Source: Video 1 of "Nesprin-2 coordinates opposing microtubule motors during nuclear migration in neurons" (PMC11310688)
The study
The authors use mouse cerebellar granule cells, young neurons that migrate during brain development, to ask how the microtubule motors dynein and kinesin-1, and the nuclear envelope protein Nesprin-2, take part in moving the nucleus.

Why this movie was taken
It compares nuclei in control cells and in cells expressing dominant-negative constructs against one motor. Magenta is DsRed-NLS, marking the nucleus; green is GFP or a GFP-labelled construct, showing the cell. A title card opens the lobe culture part (isolated cerebellar lobes); the text gives control GFP, Lis1N and Kif5B-tail there. The reaggregate culture part ends the movie, with five labelled rows: EGFP (control), Lis1N and p150-CC1 (both against dynein), Kif5B-tail and KLC1-TPR (both against kinesin-1). In these rows the left image is green plus magenta and the right is magenta alone. Layout of the lobe part was not checked. Confocal imaging, one frame every 30 s for 1 h, with a printed clock in minutes; played at 20 frames per second. Scale bar 5 µm.

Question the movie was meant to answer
How does the nucleus move over an hour in control cells, and does interfering with either motor change that movement?

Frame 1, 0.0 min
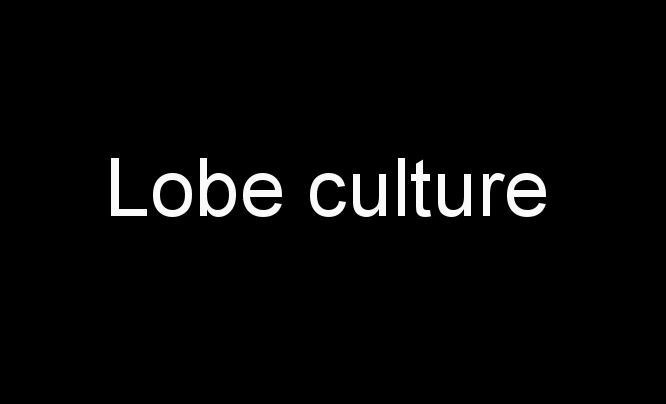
A migrating cerebellar granule cell has to carry its nucleus, its largest and stiffest cargo, into the leading process it extends ahead of the soma. From other work, microtubules run around the nucleus and into that process, and Nesprin-2 spans the outer nuclear membrane as part of the LINC complex, which couples the nucleus to the cytoskeleton. Nesprin-2 can recruit both dynein, which walks toward microtubule minus ends, and kinesin-1, which walks toward plus ends, so the nucleus's path should depend on how the tracks are oriented and which motors are engaged. Actomyosin can also push or pull the nucleus, so motor inhibition need not stop it entirely.

The experiment weakens one motor at a time. Lis1N probably interferes with the Lis1 that dynein needs for efficient force production, while the Kif5B tail lacks the motor domain and should compete with intact kinesin-1 for its binding partners. DsRed-NLS will report nuclear position and shape, and GFP the cell around it.

The lobe culture comes first, where neurons remain within cerebellar tissue, closer to their native surroundings than reaggregates. This opening card shows no cells, so the starting position of the nuclei, and any motor effect, cannot yet be judged.

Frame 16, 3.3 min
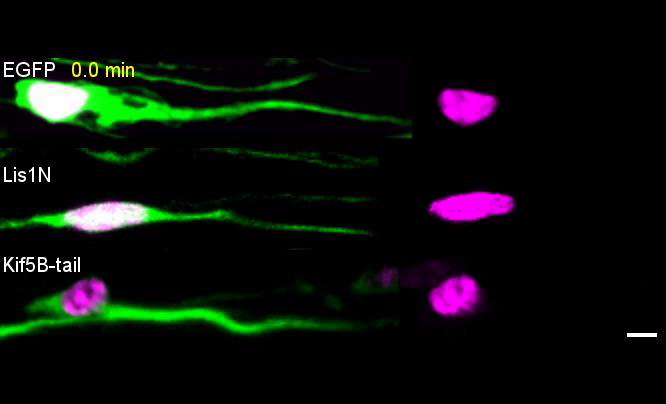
By the printed clock this is 0.0 min, so the frame shows where each nucleus starts and no movement yet. The control neuron seems poised for a nuclear step: its nucleus sits at the rear of the soma, behind a broad cytoplasmic swelling that tapers into a long leading process. In other migrating neurons, such a swelling often holds the centrosome and gathers motors and actomyosin before the nucleus advances, but none of these is labelled here.

The Lis1N cell is spindle-shaped, with an elongated nucleus nearly filling the soma and thin processes at both ends. The Kif5B-tail cell has a rounder nucleus beside a thick process that may be its own or a neighbour's. Its GFP signal is largely absent from the nucleus, as expected if the tail construct stays in the cytoplasm, where it could compete for kinesin-1 partners.

Nuclear shape also depends on confinement and migration phase, so one cell per condition cannot tie these differences to motor loss.

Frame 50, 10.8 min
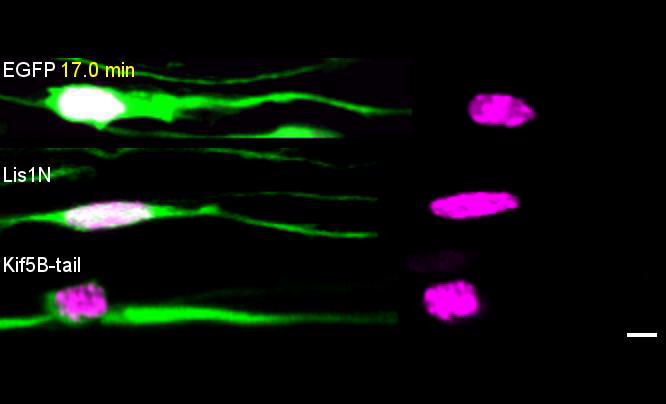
The control neuron moves its nucleus toward the leading process in a step. The nucleus barely shifts until about 5.5 min on the printed clock, then jumps roughly 3 µm by 8.5 min, hesitates, and creeps on to about 5.5 µm in total. The soma's rear comes along and the cytoplasm ahead shortens, supporting the earlier reading that this cell was poised to step. The nucleus elongates and develops a narrower front, as if pulled from ahead, although squeezing from behind or confinement could also shape it.

The Lis1N nucleus stays put, slightly longer but with no net advance. The Kif5B-tail nucleus makes no forward progress either, yet it is not inert: its outline and chromatin pattern keep changing, suggesting rotation or local deformation, and the cytoplasm behind it shrinks to a thin rim.

Both results fit a need for each motor, but a resting phase in these single cells could look the same over 17 min.

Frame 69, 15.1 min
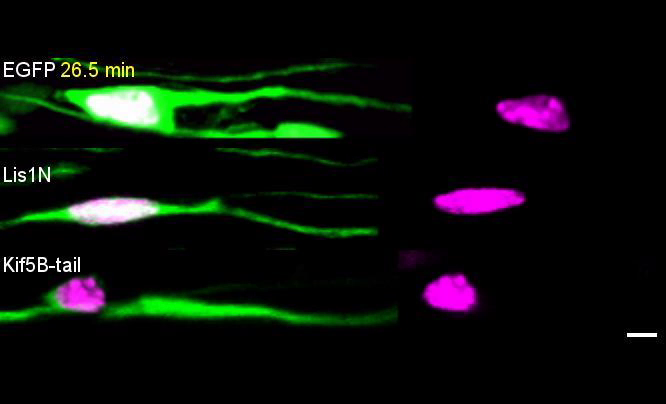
The control neuron keeps translocating its nucleus within the cell, adding about 5 µm in 9.5 min. The broad front of the cytoplasmic swelling stays nearly fixed while the nucleus advances into it, leaving only about 3 µm of cytoplasm ahead. Between 21.5 and 23.5 min the nuclear front gains ground while its rear stalls and the nucleus stretches; the rear then catches up by 25 min. That inchworm-like sequence suggests pulling from ahead, probably by motors on the envelope. Cytoplasm lengthens behind the nucleus, which fits poorly with a soma rear simply pressing on it, though actomyosin could still contribute.

The Kif5B-tail cell moves its process without its nucleus. The construct-rich base of the thick process draws ahead, so a paler gap between nucleus and process widens from about 2 to 6 µm, while the nucleus makes no net progress and its chromatin pattern keeps rearranging. In granule cells, microtubules move in bulk into the proximal leading process before the nucleus follows (PMC5331215), so this may be that first stroke, although the cause is not shown.

The Lis1N nucleus swings about 2.5 µm forward by 23 min and falls back by 26 min; its process swings too, so this is probably drift. A long rest could still explain both stalls.

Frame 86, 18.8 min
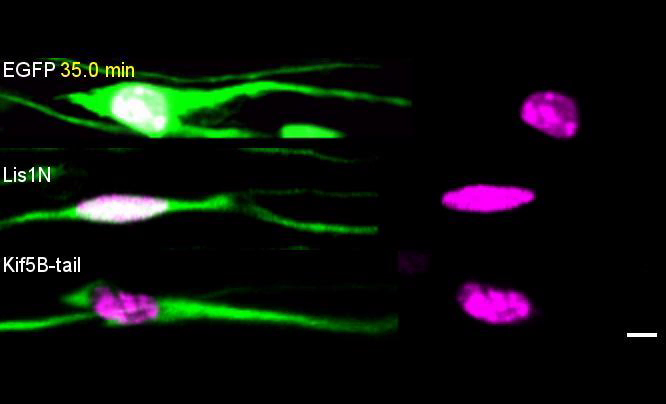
The Kif5B-tail neuron now makes a nuclear step. Until 32 min on the printed clock its nucleus creeps about 2–3 µm forward, but the base of the process moves as far, so this is probably movement of the whole cell or tissue. The nuclear front then surges about 3.5 µm by 33.5 min and as much again by 35 min, while the rear gains only about 4 µm in all. The nucleus stretches from roughly 8 to 12 µm as it closes the gap and meets the thick process, which now looks like its own, and cytoplasm trails behind. This front-first motion suggests pulling toward the process, probably by dynein or residual kinesin-1; actomyosin could contribute. The construct has therefore not abolished forward steps in this cell.

The control nucleus finishes its inchworm cycle: its rear catches up about 4 µm by 30.5 min, and the nucleus rounds and nearly stops after 32 min, as if the load has eased.

The Lis1N nucleus keeps its spindle shape. Its late shift of about 1.4 µm is matched by the process ahead, suggesting drift rather than translocation within the cell.

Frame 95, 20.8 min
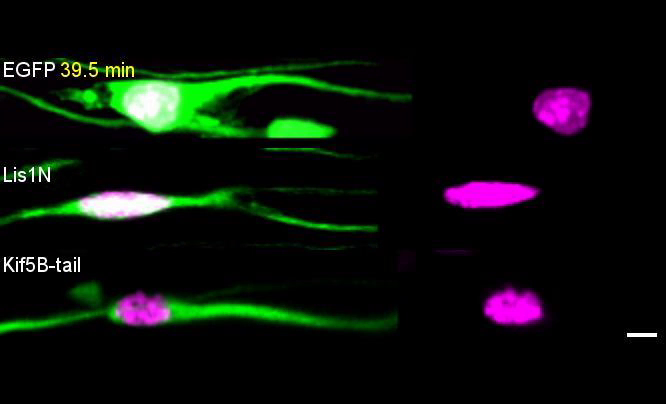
The Kif5B-tail neuron completes its nuclear step. The front gains only about 2 µm while the rear gains about 4 µm, so the stretched nucleus shortens, rounds and lines up with the process. This front-first, rear-later cycle resembles the control's, suggesting that the nucleus can still be pulled and then recoil under kinesin-1 inhibition, perhaps helped by contraction behind it. The wedge I called trailing cytoplasm is left behind, separates from the soma and dims, so it is either a shed remnant or part of an overlapping neighbour.

The control neuron brings up its rear. Its nucleus adds about 2 µm, mostly by 37.5 min on the printed clock, then pauses again. Between 36.5 and 37.5 min the broad tail collapses into beads and thin strands, as if it were draining or retracting. Actomyosin is a plausible driver, but it is not labelled.

The Lis1N nucleus remains elongated and shifts by only about 0.5 µm. Its lack of translocation now outlasts the Kif5B-tail cell's early stall, which fits impaired dynein better than a pause, though it is still only one cell.

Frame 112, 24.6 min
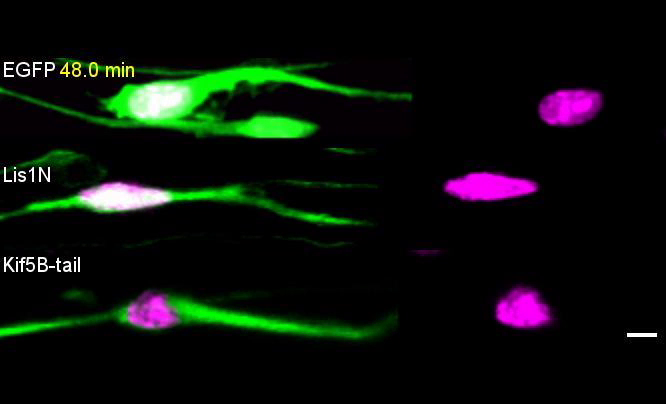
The control neuron seems to be setting up its next nuclear step. Its beaded tail is drawn into the soma, and the broad swelling ahead resolves: the lower side thins to strands while cytoplasm thickens farther along the upper process, like a new dilation forming. The nucleus turns angular around 42.5 min on the printed clock, then becomes an oval tilted toward that process. Its front gains about 2 µm and its rear about 1 µm, consistent with renewed pulling toward the chosen branch, although narrowing of the soma could also reshape it. The neighbouring soma below moves the opposite way, so field drift is not the cause.

The Kif5B-tail nucleus creeps 1.5–2 µm forward, mostly between 41 and 42.5 min, then nearly stalls while its outline and chromatin pattern keep changing. Motion thus continues but slows, perhaps a pause between steps.

The Lis1N nucleus wobbles with its process and returns, with no net advance along the cell, extending the pattern expected if dynein is impaired.

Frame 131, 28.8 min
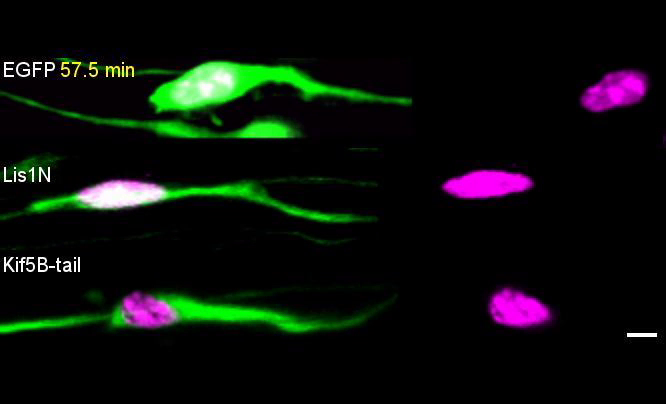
The control neuron makes the step it seemed to be preparing. After a slow start, its nucleus moves about 8 µm toward the upper process, at close to 1 µm/min after 49.5 min on the printed clock with a brief slowdown near 55 min. The soma's rear keeps pace and the lower strands are lost, leaving one path. Both nuclear ends advance almost together, unlike the earlier inchworm steps, so traction on the envelope and contraction behind could be acting in concert; neither is labelled.

The Kif5B-tail nucleus edges forward about 1 µm by 51 min, then slips back to end about 2 µm behind that point. The soma recoils with it and the process develops a kink closer to the soma, while the fragment left behind the soma earlier does not shift back. That argues against field drift during the slip and suggests slack or changed tension rather than backward motor transport alone. The pause I suggested has therefore not led to another step.

The Lis1N nucleus still shows no net advance, its tips slightly blunter.

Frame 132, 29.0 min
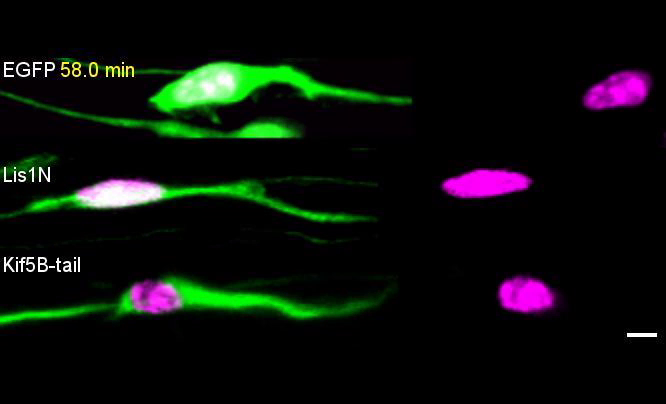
Over this half minute on the printed clock, no neuron makes a clear nuclear step. The Kif5B-tail neuron shifts sideways by about 2 µm as a whole: its nucleus, the kink in its process and a faint neighbouring fibre all move together, so the tissue or field probably moved. The nuclear front keeps its distance from the kink, which argues against transport into the process. The rear does come forward by about 1 µm more than the front, and the nucleus shortens and rounds. That could be elastic recoil or a turn, but a focus change with the jump could do the same.

The control nucleus advances only about 0.4 µm, consistent with its step continuing but too small to establish it alone. The Lis1N nucleus still shows no net advance.

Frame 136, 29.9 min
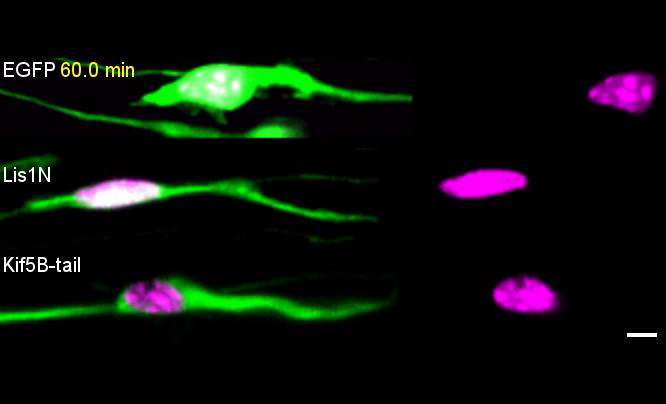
The control neuron pauses after its long nuclear step. Its nucleus gains about 0.5–0.8 µm, mostly by 58.5 min on the printed clock, then takes a teardrop shape with a blunt, bulging front and tapered rear. The soma's rear no longer keeps pace: from about 59 min it extends roughly 3 µm backward as a pointed tail, perhaps cytoplasm flowing into a trailing process as rear contraction relaxes, or a new protrusion.

The Kif5B-tail nucleus lengthens again by about 1 µm, mainly rearward, as its chromatin pattern changes. This quick reversal makes turning or a focus change likelier than elastic recoil for its earlier rounding. The Lis1N nucleus and its process shift together by about 0.5 µm, with no translocation.

Over the hour, the control nucleus stepped repeatedly, the Kif5B-tail nucleus made one main step, and the Lis1N nucleus made none. This suggests a stronger dependence on dynein than on kinesin-1 in lobes, but only one cell represents each condition.

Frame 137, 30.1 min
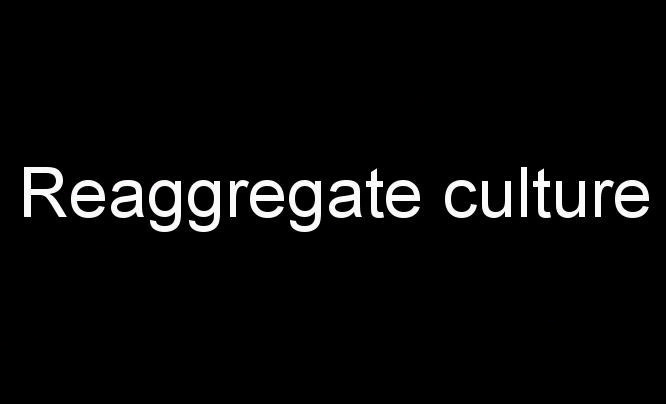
The movie leaves lobe tissue for reaggregate culture, and this card shows no cells, so there is no new evidence on nuclear movement yet. In such cultures, granule cells are typically dissociated, allowed to cluster and plated, and neurons then migrate out along neurites and the coated surface. With less surrounding tissue, their nuclei probably face less squeezing, so motor pulling may be easier to separate from confinement and tissue drift.

This part should also test each motor with a second construct. p150-CC1, a dynactin fragment, competes with dynactin for dynein, while Lis1N targets a different dynein regulator. KLC1-TPR is the cargo-binding part of the kinesin light chain and, from other work, can bind Nesprin-2, so it may block kinesin-1 recruitment to the nucleus. If both constructs against one motor give the same defect, an off-target effect becomes less likely, and the single-cell contrast seen in the lobe gains weight.

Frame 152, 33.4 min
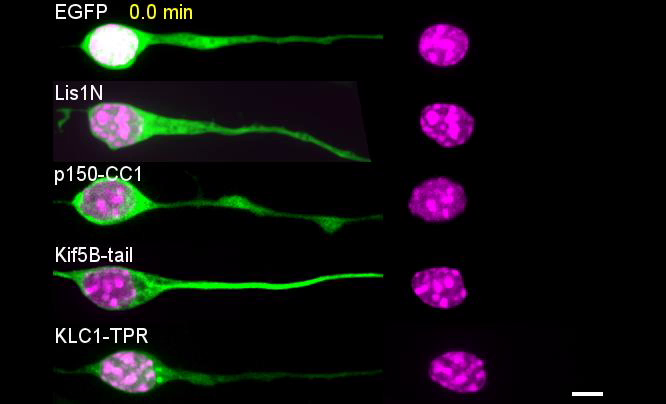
By the printed clock this is 0.0 min, so all five reaggregate neurons are at their start and no movement can be judged. Each is polarised, with the nucleus in the soma behind a leading process, so none of these constructs prevents a leading process in these cells.

The control neuron has a dilation about 14 µm ahead of its nucleus. The Lis1N neuron has a broad cytoplasmic cone, and the p150-CC1 neuron two separate swellings along a thin process. Dynein-inhibited cells can therefore form forward swellings; whether the nucleus follows is the test.

Kif5B-tail is sparse in the nucleus and strong in the process, perhaps through the microtubule-binding site known in kinesin-1 tails. KLC1-TPR forms small puncta just ahead of the nucleus, possibly cargo-bound or aggregated protein.

The Lis1N nucleus is oval here, so its spindle shape in the lobe probably reflected confinement more than dynein loss. Bright intranuclear DsRed-NLS patches will help reveal rotation.

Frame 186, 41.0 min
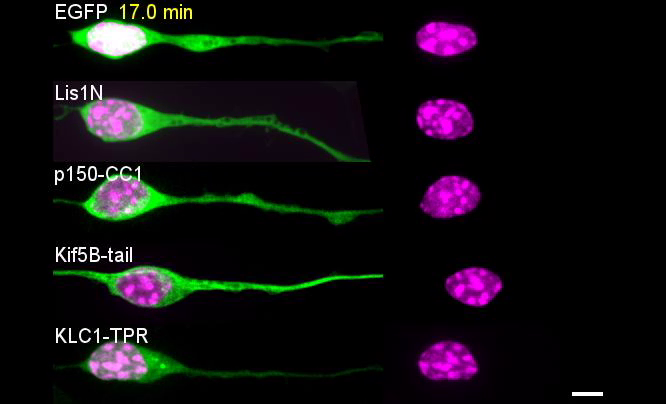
The Kif5B-tail neuron makes the only clear nuclear translocation. Its nucleus gains about 4 µm by 8.5 min on the printed clock, nearly stalls until 14 min, then adds roughly 1.5 µm. The soma's rear follows while the process bend stays nearly fixed, so this is real movement, probably dynein-driven with actomyosin help. Meanwhile the construct's signal splays into strands beside the nucleus, perhaps microtubule bundles parting around it.

The KLC1-TPR nucleus instead swings back about 3.5 µm by 10 min, with its neighbouring puncta, then returns to its starting place by 14 min as it bulges sideways. By 17 min the bulge is gone and the nucleus ends almost 2 µm behind its start. Its chromatin patches rearrange too, suggesting force and turning without directed progress. The two kinesin-1 constructs thus disagree so far.

The Lis1N nucleus makes no advance, although its patches shift. The p150-CC1 nucleus moves about 2 µm, but its swellings shift nearly as far, so most is whole-cell movement. The control nucleus elongates after 11.5 min without a step, showing that a 17 min stall alone cannot prove motor loss.

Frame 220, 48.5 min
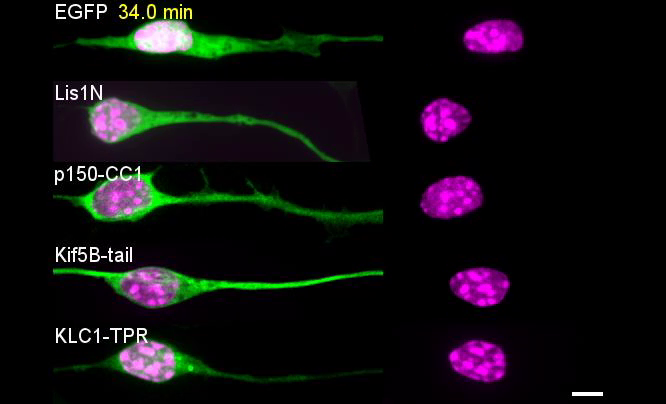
The control neuron ends its stall with a nuclear step of about 7.5 µm. After stretching and hesitating until about 25.5 min on the printed clock, its nucleus moves forward, rear end first, then both ends advance together, at about 1 µm/min by 31–34 min. The dilation ahead moves much less, so the nucleus closes in on it while a thicker tail is left behind. Pulling into the dilation is likely, with rear contraction possibly helping.

The KLC1-TPR nucleus now advances by about 5 µm with one short setback, tilting on the way, so my earlier contrast between the kinesin-1 constructs was largely timing. Its bright punctum runs about 5 µm ahead of the nuclear front by 25 min and then falls back toward it, so it moves independently of the nucleus. The Kif5B-tail nucleus nets only about 1 µm: it slips back 1.7 µm at 27–29 min along a stationary process and then recovers. Construct-labelled strands lie across it.

Neither dynein-inhibited nucleus advances. The Lis1N nucleus bulges and rounds in place. The p150-CC1 process spreads distally and then thins, and sprouts filopodia-like side branches, so the cell is still remodelling actively. This fits a defect in moving the nucleus rather than general inactivity.

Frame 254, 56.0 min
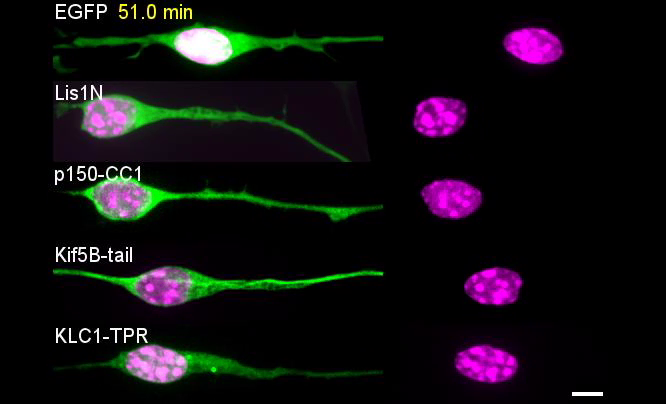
The control neuron moves its nucleus forward in two bouts, about 2.5 µm by 37 min on the printed clock and another 4.5 µm after 45.5 min. Between them the rear catches up and the nucleus rounds, consistent with pull and release, then slips back about 1.3 µm between 42 and 45.5 min while the distal process holds its place. Backward slips are thus part of normal stepping.

The Lis1N nucleus pushes a lobe about 3 µm long toward the process at 35–36 min, but loses it by 38 min and ends slightly farther back. Cytoplasm swells into the process base at the same time. Some force thus still deforms the envelope, perhaps actomyosin squeezing, residual dynein or kinesin-1, without carrying the nucleus. The p150-CC1 nucleus also stays put while distal cytoplasm condenses into a compact swelling and side branches shorten.

The Kif5B-tail nucleus gains about 2 µm, mostly after 45.5 min. The KLC1-TPR nucleus advances about 2.5 µm by 39.5 min, then slips back about half that while a dilation broadens ahead. Its punctum runs far down the process by 44.5 min and returns about 10 µm within 1.5 min, motion suggestive of motor transport. Kinesin-1 inhibition thus permits nuclear movement, though slower than the control's.

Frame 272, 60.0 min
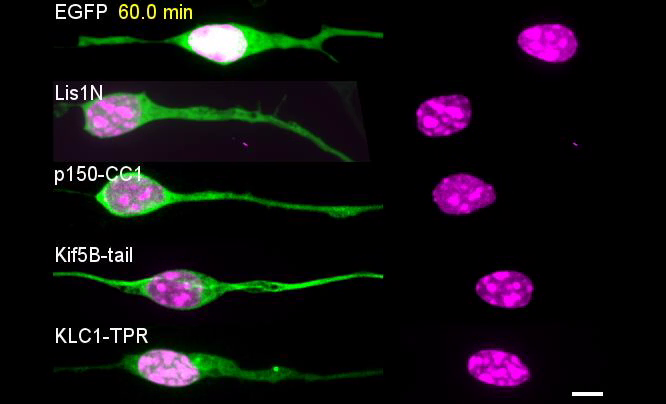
The p150-CC1 neuron shows force reaching the nucleus without becoming sustained transport. Its nucleus creeps about 1 µm by 55.5 min on the printed clock, then between 56 and 57 min thrusts a lobe roughly 4 µm into the process. Bright chromatin patches enter the lobe and the nucleus becomes dumbbell-shaped, while cytoplasm surges into the process base just ahead. By 60 min the lobe has mostly recoiled, leaving about 2 µm of net advance along a nearly stationary process. So much content moving at once suggests actomyosin squeezing from behind, although pulling from ahead is possible; either way the gain is not fully held. The Lis1N nucleus moves only about 0.5–1 µm.

The control nucleus glides about 2.5 µm as its tail thins. The Kif5B-tail nucleus jumps about 2 µm between 54 and 55.5 min, then slips slightly. The KLC1-TPR nucleus slips back about 1.5 µm, then gains about 3 µm, while its punctum travels about 10 µm ahead independently.

Over the hour, the Lis1N nucleus does not translocate and the p150-CC1 nucleus gains only about 2 µm beyond whole-cell movement, whereas both kinesin-1 constructs permit slower movement, with the largest backward slips under KLC1-TPR. This supports the lobe contrast, though each condition is one cell.

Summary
A migrating granule cell moves its nucleus into the leading process in bouts. Other work shows that Nesprin-2 recruits dynein and kinesin-1 to the nuclear envelope (PMC13001094), with actomyosin also able to push or pull.

In lobe tissue, the control nucleus stepped repeatedly, roughly 25 µm in all. Around 21–30 min its front advanced first and its rear caught up; at 49–57 min both ends moved almost together. The Kif5B-tail nucleus stalled while its construct-rich process base drew about 6 µm ahead, then closed that gap in one main front-first step at about 32–38 min, and later slipped back. The Lis1N nucleus made no net advance along its process.

In reaggregates, the control nucleus stalled until about 25 min, then stepped and paused, with one slip of about 1.3 µm, ending about 17 µm forward. Kif5B-tail gained about 10 µm and KLC1-TPR about 6 µm, with slips. p150-CC1 gained about 4 µm, roughly half of it whole-cell movement, and Lis1N none. All kept their leading processes. Front-first stretching suggests pulling, but neither motors nor force was visualised.

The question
Partly answered. Control nuclei move forward in steps with pauses. Dynein inhibition gives the stronger defect: Lis1N nuclei stay in place in both cultures (lobe 35 and 58 min; reaggregate 0 and 60 min), and p150-CC1 moves little. Kinesin-1 inhibition slows nuclei but does not stop them; Kif5B-tail steps by 35 min in the lobe and advances in the reaggregate. Movement looks less persistent under KLC1-TPR, which slid back about 3 µm early on; Kif5B-tail's reaggregate slips are about as small as the control's.

The movie shows one cell per condition, with unknown expression levels. The control's own 25 min stall and the modest gap between p150-CC1 and KLC1-TPR show why many cells are needed. It does not test Nesprin-2's role.

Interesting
1. Dynein-inhibited reaggregate nuclei briefly pushed lobes toward the process (Lis1N at 35–36 min, p150-CC1 at 56–58 min) and then largely recoiled. Cytoplasm surged into the process base at the same time, and chromatin entered the p150-CC1 lobe, so actomyosin may squeeze from behind; residual motors could also pull. The shapes are clear, the cause is not. Test: label microtubules and myosin II, then add blebbistatin or disrupt the LINC complex.

2. Chromatin patterns rearranged in stalled Kif5B-tail, KLC1-TPR and Lis1N nuclei. Opposing or unbalanced forces may turn a nucleus without carrying it. I am moderately confident about rotation, since focus changes and deformation can mimic it. Test: track chromocentres in 3D, with and without Nesprin-2.

3. A KLC1-TPR punctum shuttled about 10 µm along the process in both directions, independently of the nucleus. The two-way runs suggest cargo carried by motors, although an aggregate moving with cytoplasm is possible. The independent movement is fairly certain, its identity unknown. Test: co-label organelles and microtubules, image faster, and compare a KLC1-TPR mutant unable to bind cargo.

